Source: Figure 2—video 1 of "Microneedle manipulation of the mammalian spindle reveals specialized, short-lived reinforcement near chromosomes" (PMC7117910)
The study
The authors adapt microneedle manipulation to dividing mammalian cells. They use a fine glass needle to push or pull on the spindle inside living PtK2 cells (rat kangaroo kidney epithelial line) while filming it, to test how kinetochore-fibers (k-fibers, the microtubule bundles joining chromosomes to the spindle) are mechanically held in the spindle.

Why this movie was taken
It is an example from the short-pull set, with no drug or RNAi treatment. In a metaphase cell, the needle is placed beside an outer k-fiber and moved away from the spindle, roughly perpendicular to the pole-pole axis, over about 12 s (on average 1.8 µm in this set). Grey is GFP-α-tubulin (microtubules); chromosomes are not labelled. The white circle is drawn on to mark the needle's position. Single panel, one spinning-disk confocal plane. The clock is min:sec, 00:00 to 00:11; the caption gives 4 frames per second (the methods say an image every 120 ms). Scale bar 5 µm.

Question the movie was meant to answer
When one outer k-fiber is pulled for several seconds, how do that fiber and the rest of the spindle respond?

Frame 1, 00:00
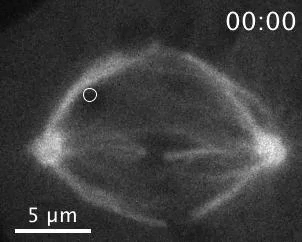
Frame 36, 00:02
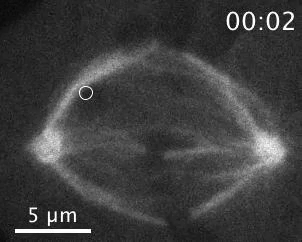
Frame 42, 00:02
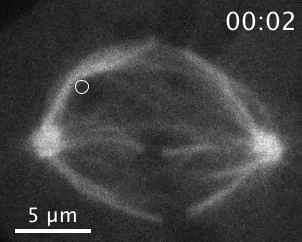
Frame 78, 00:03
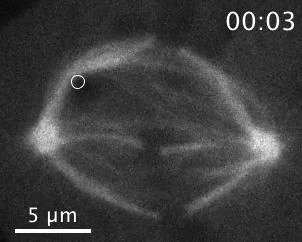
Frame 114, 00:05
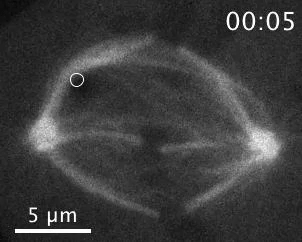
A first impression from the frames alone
The two ends look unequally held: the fiber pivots at the pole but keeps its angle near the chromosomes. Seen: read roughly off the contact sheets, the pole-side stretch steepens by about 10° in the image between the first and last frames. The spindle axis tilts about 3° in the opposite sense, so relative to the axis the swing is slightly larger. The needle mark stays about 4.5 µm from the near pole, so this stretch swings rather than lengthening. The stretch past the needle flattens by several degrees, while the faint final segment changes angle by only a few degrees at most. Inference: minus ends focused at the pole may act more like a hinge, and the chromosome end more like a clamp that fixes orientation as well as position. The notes treat the unchanged end angle as uninformative. Its constancy while the adjacent stretch rotates is a separate test, because a freely pivoting end should rotate too. The final segment is short and dim and a rotation of a few degrees is within error, so this is suggestive only.

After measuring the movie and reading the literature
Pulled chromosome fiber swings at its pole end
When a needle pulls on a microtubule bundle in a dividing cell, the bundle swings by about 11° near the spindle pole while its chromosome end seems to keep its angle, though that end is too blurred here to measure well; the source paper already reports this contrast as a main result.

The reader saw a pulled kinetochore-fiber swing at the spindle pole while its chromosome end kept its angle, and suggested a hinge at one end and a clamp at the other. The swing is real. The constant chromosome end cannot be measured cleanly in this cell. The interpretation is the source paper's own published conclusion.

The decisive test in this cell came out weak. Ten ways of measuring the chromosome end give changes from -12 to +8°, with seven between -3.0 and +0.5°. The outer edge near the tip also dips by about 10° in mid-movie and recovers. More than one strand runs here, which probably explains the spread, but without a kinetochore label this is unproved. An unpulled fiber in the middle of the spindle also turns more in its pole half than at its chromosome end, although its early trace is faint.

What is firm, in one of one cell, is the pole side. Relative to the pole-pole axis it turns from 59.8° to 71.3°, a swing of 11.4°, while the axis tilts by 3.2° and the needle stays 4.1-4.3 µm from the pole. The stretch past the needle flattens by 6.6° along the inner strand but not along the outer edge.

Clearer fibers in two other movies agree with the reading. In one wild-type 60 s pull the chromosome end turns about 4° while the neighbouring stretch turns about 30°. In one PRC1-depleted cell they turn about 16° and 19°, nearly together. These are single cells with hand-placed windows, and pole pivoting was not measurable in them.

The paper states that pulled fibers pivot around poles but not chromosomes and draws this in its model figure. Its support is negative curvature near chromosomes in 4 of 7 cells after 12 s pulls and 17 of 23 after 60 s, and in matched sets 13 of 17 wild-type cells against 1 of 12 after PRC1 depletion. A supplement maps curvature on what looks like this spindle and also shows faint pole-side negative curvature, so a perfectly free pole hinge is not shown. The proposed rod-model test appeared in 2022 (PMC9642996): end forces and moments are not enough, and about 3 µm of lateral anchorage near chromosomes is needed.

Nothing new remains: the reading is right, already reported, and only partly visible in this movie.

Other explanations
1. A clamp at the kinetochore alone. About 6%. The tip angle cannot exclude it. PMC9642996 finds that a moment at the kinetochore gives negative curvature but in the wrong place, and that about 3 µm of lateral anchorage is needed.
2. In this cell, the apparent constancy comes from an overlapping, unloaded bundle. About 7% as the full explanation, higher as a contributor. For: split strands, outer edge past the needle hardly flattening, strong window dependence. Against: the authors trace one fiber, and the clearer fiber in the wild-type 60 s movie shows the contrast.
3. Whole-spindle tilt. Excluded for the pulled fiber's pole swing: the axis turns only -3.2° and angles are relative to it. Local reorganisation around the pole is not excluded, since the middle fiber's pole half also turns.
4. Deformation fading with distance in a uniformly crosslinked network. About 2%. The paper plots such decay but finds negative curvature 1-3 µm from chromosomes wherever the needle sits.

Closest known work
PMC7117910 (source; opened, passages read): same claim, assay and PRC1 test. Only my tangent angles over time for this movie differ.
PMC9642996 (Suresh et al. 2022; opened, passages read): nearest other paper. It does the proposed rod-model check with Euler-Bernoulli beams on 60 s pulls, finding that lateral anchorage over about 3 µm near chromosomes keeps orientation while allowing pole pivoting. It differs in fitting shapes of 60 s pulls.
PMC9640188 and PMC5845649 (not opened; abstracts): bridging fibers, not this test.
Nothing of substance is left as new.

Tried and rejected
Polar-ray trace: biased to the bundle's lower edge and disturbed by the needle mark; kept only for poles and needle. First segment script failed and was rerun. Automatic tip position moved from x=139 to 130 px, but faint microtubules inflate the early value, so no shortening is claimed; the paper finds no length change. Pole-side windows in the 60 s movies are not used: the wild-type late value has SD 36°, and the PRC1 late window fell near the needle on a faint stretch. So pole pivoting was not tested in those movies. My pole-pole length is flat at 14.3-14.4 µm, whereas the paper reports shortening of manipulated spindles; near-saturated pole blobs make mine weak. My first limit of about 3° on tip rotation did not survive the window test and is withdrawn.

